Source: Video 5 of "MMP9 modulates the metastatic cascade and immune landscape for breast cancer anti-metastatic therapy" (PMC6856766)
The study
The authors use MMTV-PyMT mice, which develop mammary tumours, and inject VO-PyMT breast tumour cells (GFP and luciferase labelled) into the bloodstream to mimic circulating tumour cells reaching the lung. They test SDS3, an antibody that blocks the active forms of MMP2 and MMP9, against a nonspecific isotype control (IgG1).

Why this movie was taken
It is the control-antibody recording, paired with another movie of SDS3 treatment. An excised, agarose-inflated MMTV-PyMT lung is filmed by ex vivo time-lapse confocal microscopy 24 h after injection of IgG1-HyLite 555. Green: VO-PyMT cells (GFP). Red: the labelled IgG1. White and blue are not explained in this caption; in related lung movies white is far-red dextran plus anti-Gr1 antibody (neutrophils and monocytes), but this is unsure here. A colour bar labelled "Time" is printed; its use is not explained. Single panel, 52 frames; printed clock 0 to 1:15:39 (about 89 s per frame if evenly spaced). Scale bar 100 µm.

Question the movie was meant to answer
What do the green tumour cells in the lung do over time under control antibody, and do they change position?

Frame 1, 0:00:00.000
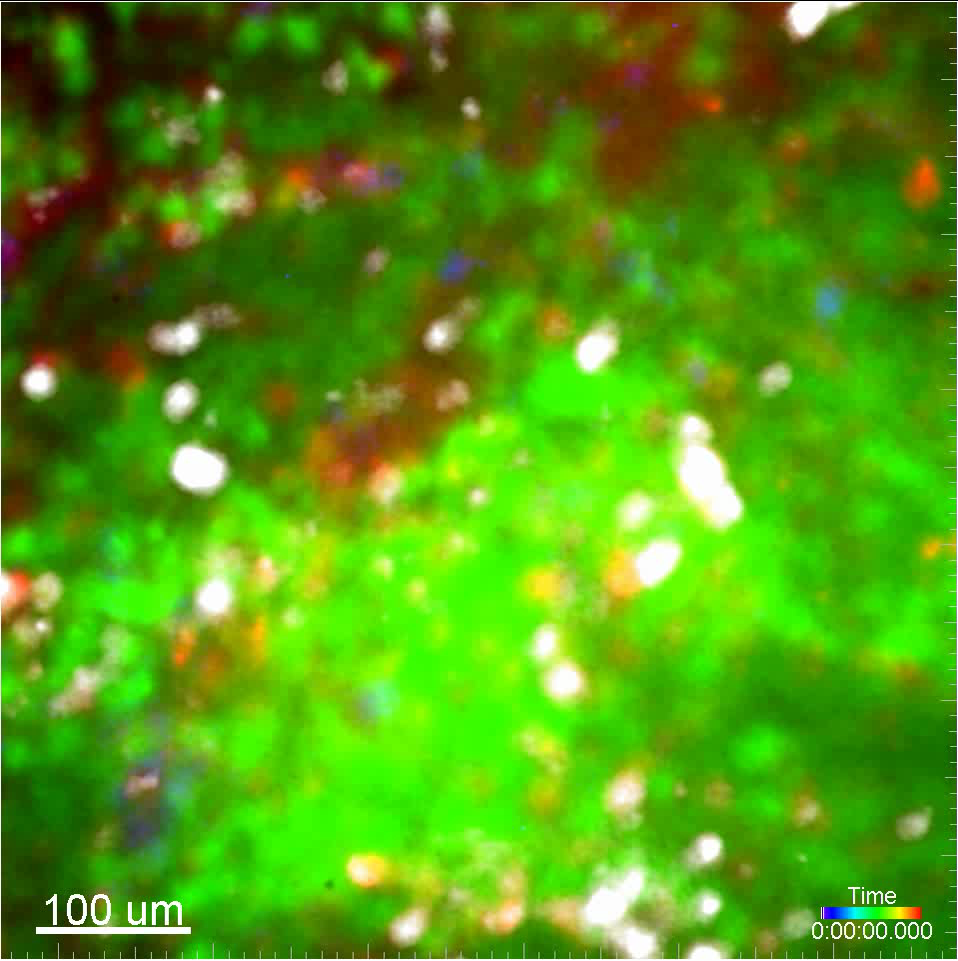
This is a piece of mouse lung colonised by breast tumour cells. In living lung, thin-walled alveoli are wrapped in capillaries, where circulating tumour cells can lodge, cross the vessel wall and grow. MMP2 and MMP9 cut basement membrane and matrix and can release growth factors, which may help tumour cells settle and move. The control IgG1 should leave these enzymes active, so the movie gives the baseline for SDS3. With the lung excised and agarose-filled, blood flow and breathing are gone; displacement would therefore mean crawling, tissue drift or fluid shifting through vessels and airspaces.

The GFP tumour cells already form an established colony: strong signal merges into a mass several hundred micrometres across, with individual borders mostly lost, partly through out-of-focus light. Near one edge of the field, smaller, separate GFP-positive bodies look like single cells or small groups. A day after injection, IgG1 persists as diffuse patches where GFP is weak, perhaps vessels or interstitium, and as compact, cell-sized spots, probably antibody taken up by phagocytes. Rounded bodies in the unexplained channel lie within and around the colony; they may be myeloid cells, though bodies up to about 40 µm long, and one elongated group of about 80 µm, are probably clusters or dextran-filled macrophages. Motility cannot be judged yet.

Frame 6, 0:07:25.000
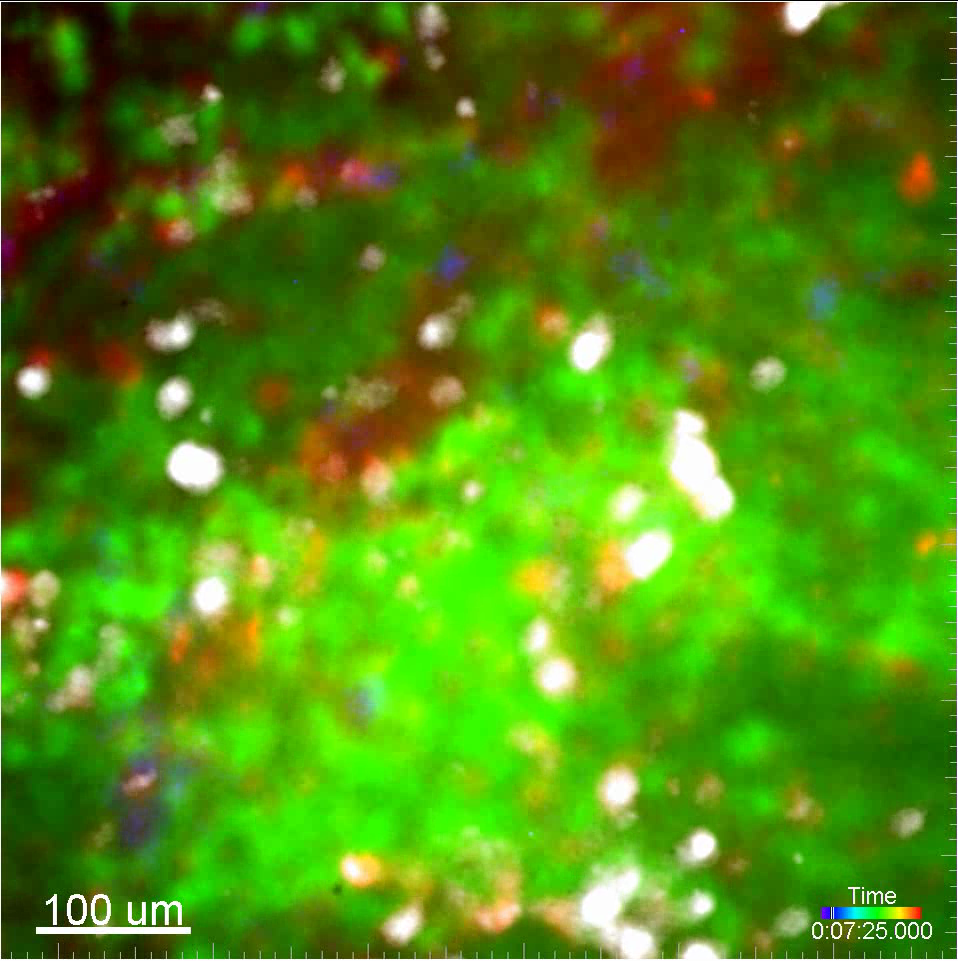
The tumour colony holds its position over these seven minutes. GFP-positive cells, IgG1-laden spots and the rounded bodies all shift together by about 4-5 µm, so the tissue is drifting and the cells are not visibly crawling through it. Once that drift is discounted, no tumour cell clearly changes neighbours, although the merged GFP signal could hide small movements inside the mass.

One GFP-positive patch at the colony margin, roughly 50 µm across and beside a bright rounded body, fades unevenly while that body stays bright: the brightest part shifts from one side of the patch toward the other before both weaken. The tumour cells there may be moving or sinking out of the focal plane, or losing cytoplasmic GFP through membrane damage; the shifting bright part suits movement or focus better than a simple leak. Bleaching probably contributes, since GFP also weakens more mildly elsewhere in the colony. Contact with the neighbouring body does not show that it attacked them.

The rounded bodies also keep their spacing. Neutrophils in other tissues often crawl several micrometres per minute, so these are more likely settled or arrested myeloid cells, or macrophages.

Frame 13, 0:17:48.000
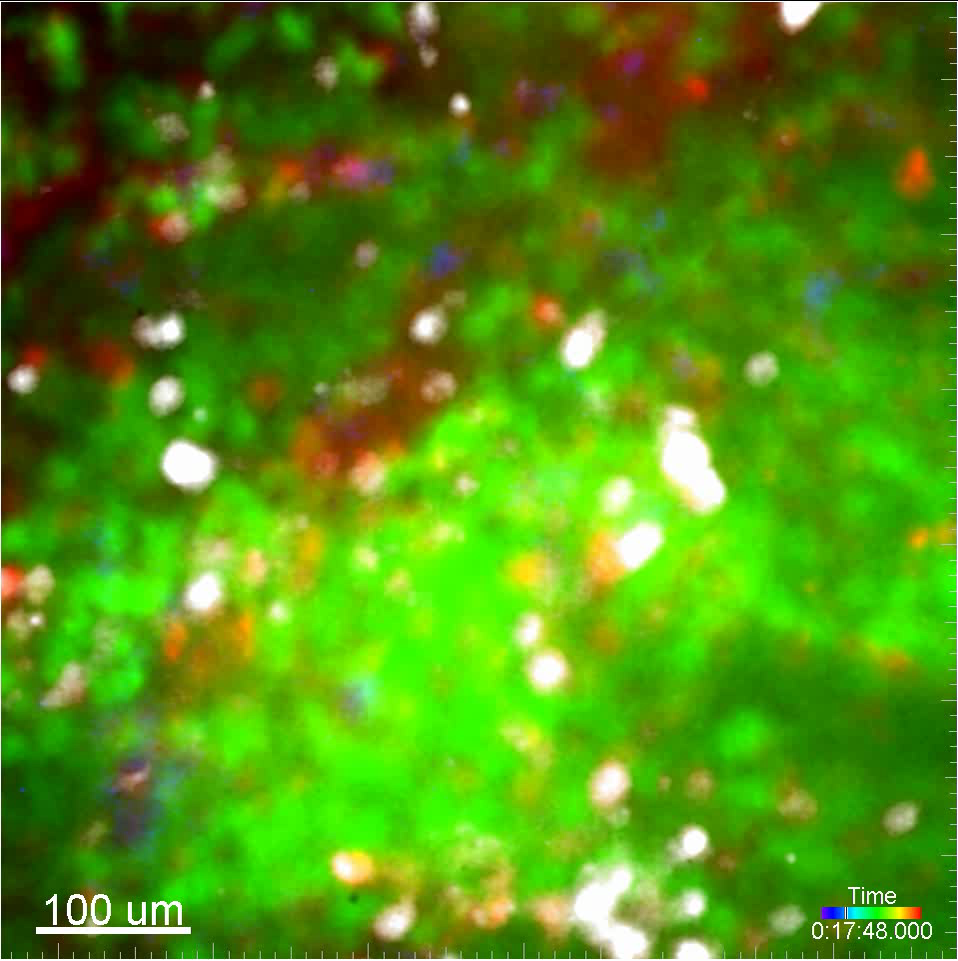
The merged tumour colony stays in place over these ten minutes, but GFP-positive material is not still everywhere. In a narrow lane beside the rounded bodies just outside the dense colony, GFP signal arrives between about 0:08:54 and 0:11:52, rises by roughly half and then stays, while its neighbours do not change. Elsewhere, a branching GFP-positive strand in the sparser tissue brightens for about three minutes and the signal spreads along one branch before fading. Tumour cells, or GFP-bearing fragments, may be entering vessels or airspaces there; a structure moving through the optical section is the main alternative. In the colony itself, GFP-positive cells, antibody spots and rounded bodies shift together by about 5-8 µm, which is continuing tissue drift.

GFP stays strong through most of the colony, which argues against widespread lysis or rapid bleaching; the margin patch remains weakened and flickers.

One antibody-positive spot near the rounded body beside that patch becomes slightly more IgG1-positive without clearly moving away, and a second IgG1-positive body shows on the opposite side of the same rounded body for only one time point, at 0:13:21. An antibody-carrying phagocyte passing through the section would explain that brief appearance.

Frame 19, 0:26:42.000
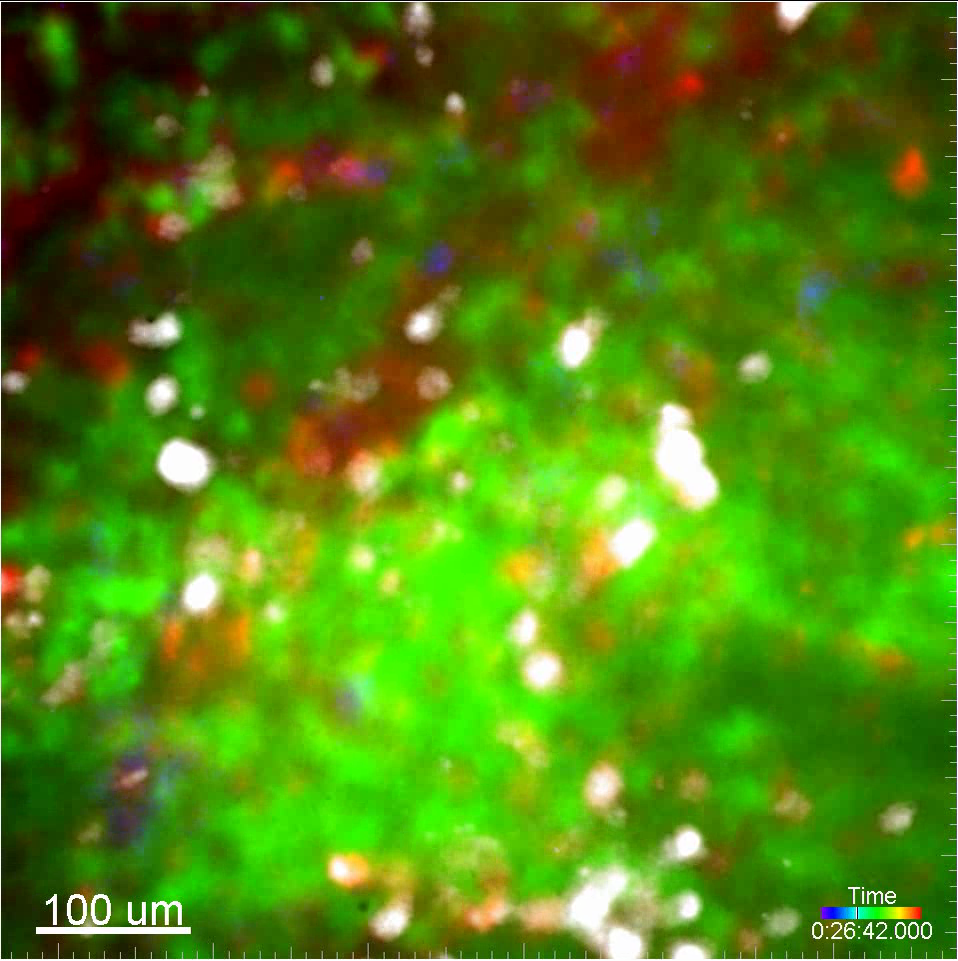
GFP-positive material in the lane outside the colony now stretches along it. By 0:25:13 it forms a column about 60 µm long, reaching from the small rounded body past its larger neighbour toward the two-lobed one, while those bodies keep their spacing. This could be one tumour cell elongating inside a narrow vessel or airspace, or several in single file; blur hides any border. The branching strand elsewhere also brightens once more, at 0:25:13.

An IgG1-positive cell at the colony margin begins to leave its rounded neighbour. From 0:17:48 to 0:23:44 its centre moves about 12 µm away from that body and its outline lengthens from about 30 to 47 µm. At 0:25:13 it shows two parts, and by 0:26:42 only a dim remnant stays at the starting place. Elongation followed by separation suits a motile phagocyte carrying antibody, probably also leaving the focal plane, though a second cell beneath it could be the remnant. Bleaching should have dimmed nearby antibody-positive cells too.

The colony itself shows no resolvable migration: its GFP-positive cells and most rounded bodies keep their arrangement while drifting together by about 2-4 µm.

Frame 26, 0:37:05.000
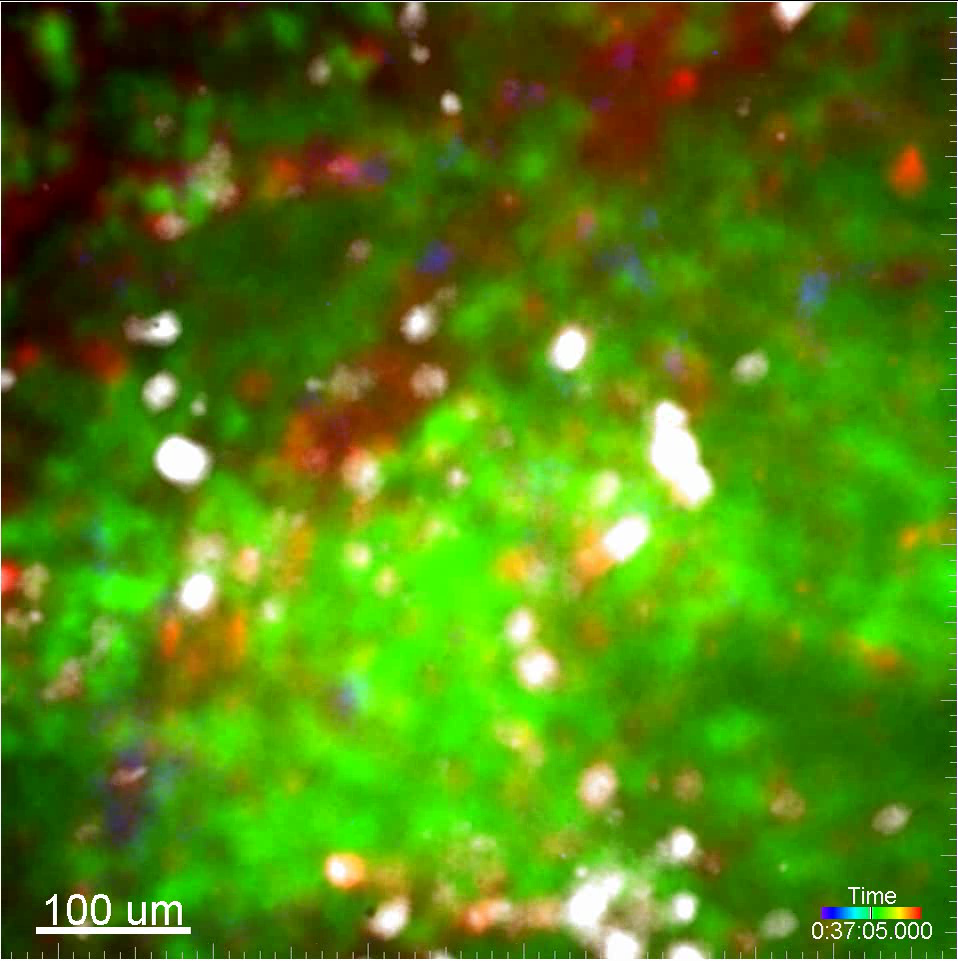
A GFP-positive body travels along the lane outside the anchored colony. The column in the lane gives way at 0:29:40 to a compact body about 15 by 25 µm beside the large rounded body; at 0:31:09 a similar body lies about 44 µm farther along, and at 0:32:38 another 37 µm on, beside the two-lobed body, while all three rounded bodies hold still. By 0:34:07 it is gone and the lane is much dimmer. If it is one object, it moves at about 25-30 µm per minute, away from the dense colony. NK cells crawling in living mouse lung average roughly 5-8 µm per minute (PMC8849286), so fluid probably carries or helps carry this tumour cell or fragment through a vessel or airspace, rather than slow matrix-cutting invasion. Several bodies appearing in turn could also give this sequence.

An IgG1-positive spot appears farther out from the colony margin and shifts about 20 µm by 0:35:36. It is probably the cell that left its rounded neighbour, but the link between them is not seen. That neighbour loses its dim tail, becomes more compact and shifts a few micrometres toward the GFP-positive mass, as a slow myeloid cell retracting its rear, or a tilt through focus, would do.

The colony's GFP-positive cells keep their arrangement.

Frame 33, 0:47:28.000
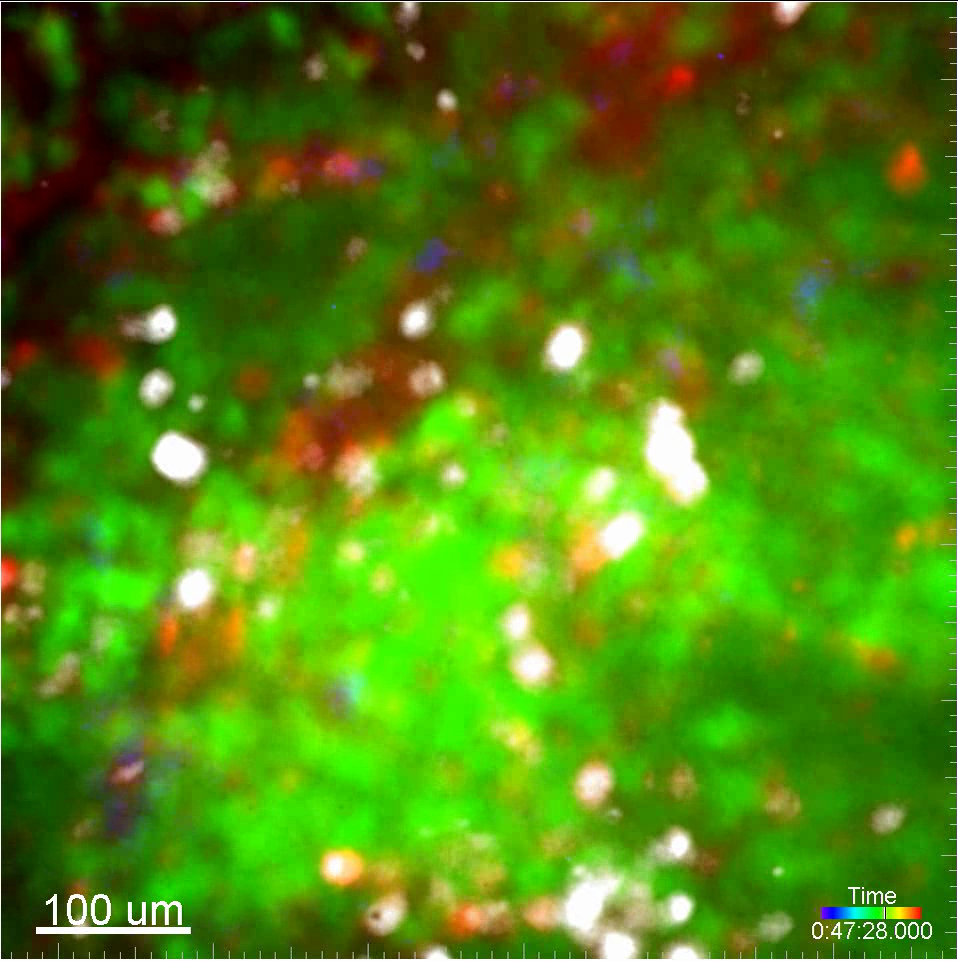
Two more bodies move along the lane outside the fixed colony. From 0:38:34 to 0:41:32 an IgG1-positive body advances about 32 µm, from beside the small rounded body to the two-lobed one, where it stays for a few minutes and then fades. A weaker GFP-positive body follows about 20 µm behind and covers about 49 µm by 0:44:30. Both move at roughly 11 µm per minute and away from the dense colony, the same direction as the earlier passage. Another faint GFP-positive body is entering the lane at 0:45:59-0:47:28. Shared path and direction point to a vessel or airspace that both antibody-carrying host cells and tumour cells can use; crawling at this pace is possible for leukocytes, but residual fluid flow could carry both. GFP alone does not prove an intact tumour cell, since a phagocyte may have swallowed GFP-bearing debris.

Within the colony, GFP-positive cells keep their neighbours and share a further drift of about 2-4 µm. Dark pits seen on the two-lobed body and on another rounded body shift against the cells' outlines, so they are probably specks or shadows in the light path, not vacuoles or nuclei.

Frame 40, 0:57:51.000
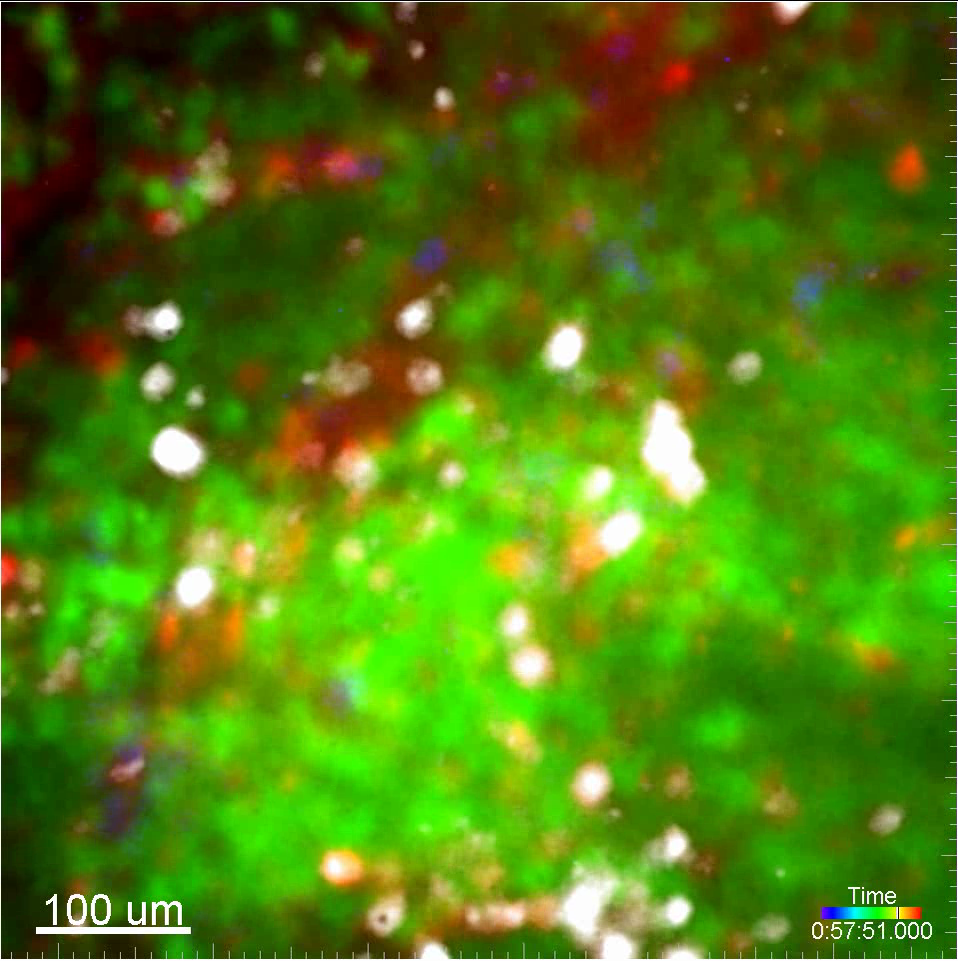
A third GFP-positive passage crosses the lane early in this interval, and then the lane falls quiet. The faint body that had entered it shifts outward by about 18 µm to 0:50:26 and a further 30 µm by 0:51:55, when it rounds the two-lobed body; it is no longer visible at 0:53:24. Like the earlier ones it heads away from the dense colony, so this small route, not the colony mass, is where GFP-positive material changes position. After that, GFP in the lane stays low and steady through 0:57:51.

The colony still does not move through the lung. Its GFP-positive cells keep their neighbours, and the shared displacement is slow tissue drift, about 3-5 µm on one side of the colony and less on the other, so the soft tissue is probably deforming slightly as well.

Beside the cluster of rounded bodies at the far colony margin, a compact IgG1-positive spot slides about 10 µm away from its neighbour within 90 seconds while dimming, which suits a motile antibody-carrying cell leaving the focal plane. Minutes later an elongated body in the unexplained channel becomes clearer there at 0:56:22. No path of arrival is visible for it, so recruitment is not shown.

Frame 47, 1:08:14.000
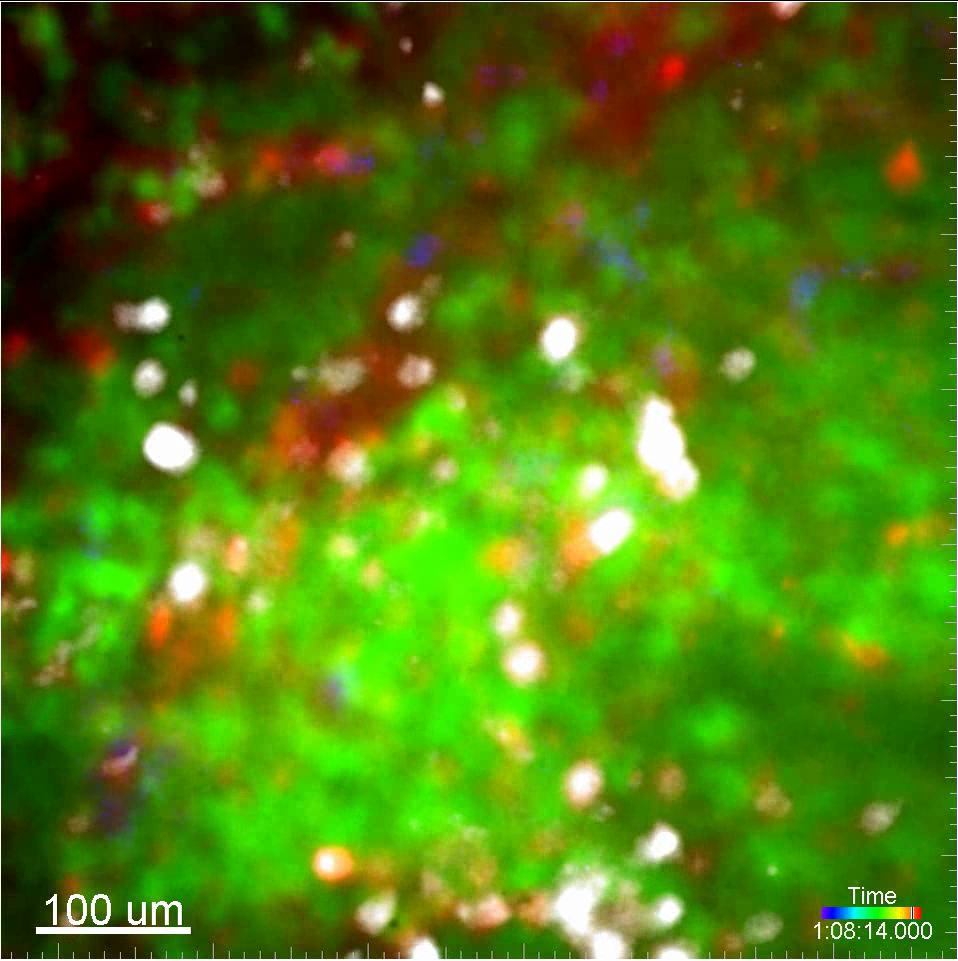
The tumour colony still holds its place after 68 minutes under control IgG1. GFP-positive cells keep their neighbours, and antibody-positive spots and rounded bodies move with them. The drift is uneven, about 6-8 µm in parts of the field but about 3 µm or less elsewhere, so the soft, agarose-filled lung is probably deforming or settling rather than being crossed by crawling cells.

The lane outside the colony carries no further GFP-positive body in these ten minutes. The earlier traffic was therefore brief; fading residual flow, an emptied vessel or loss of mobile cells could each explain why it stopped.

The two-lobed body keeps both lobes as the tissue carries it away from its dark pit, which now lies in the tissue beside it. The pit of the body near the far margin likewise ends up at that cell's edge. This supports reading the pits as specks or imaging shadows that the cells drift past.

Near the far margin, one rounded body brightens without leaving its neighbours, more likely a small depth change than myeloid activation or recruitment.

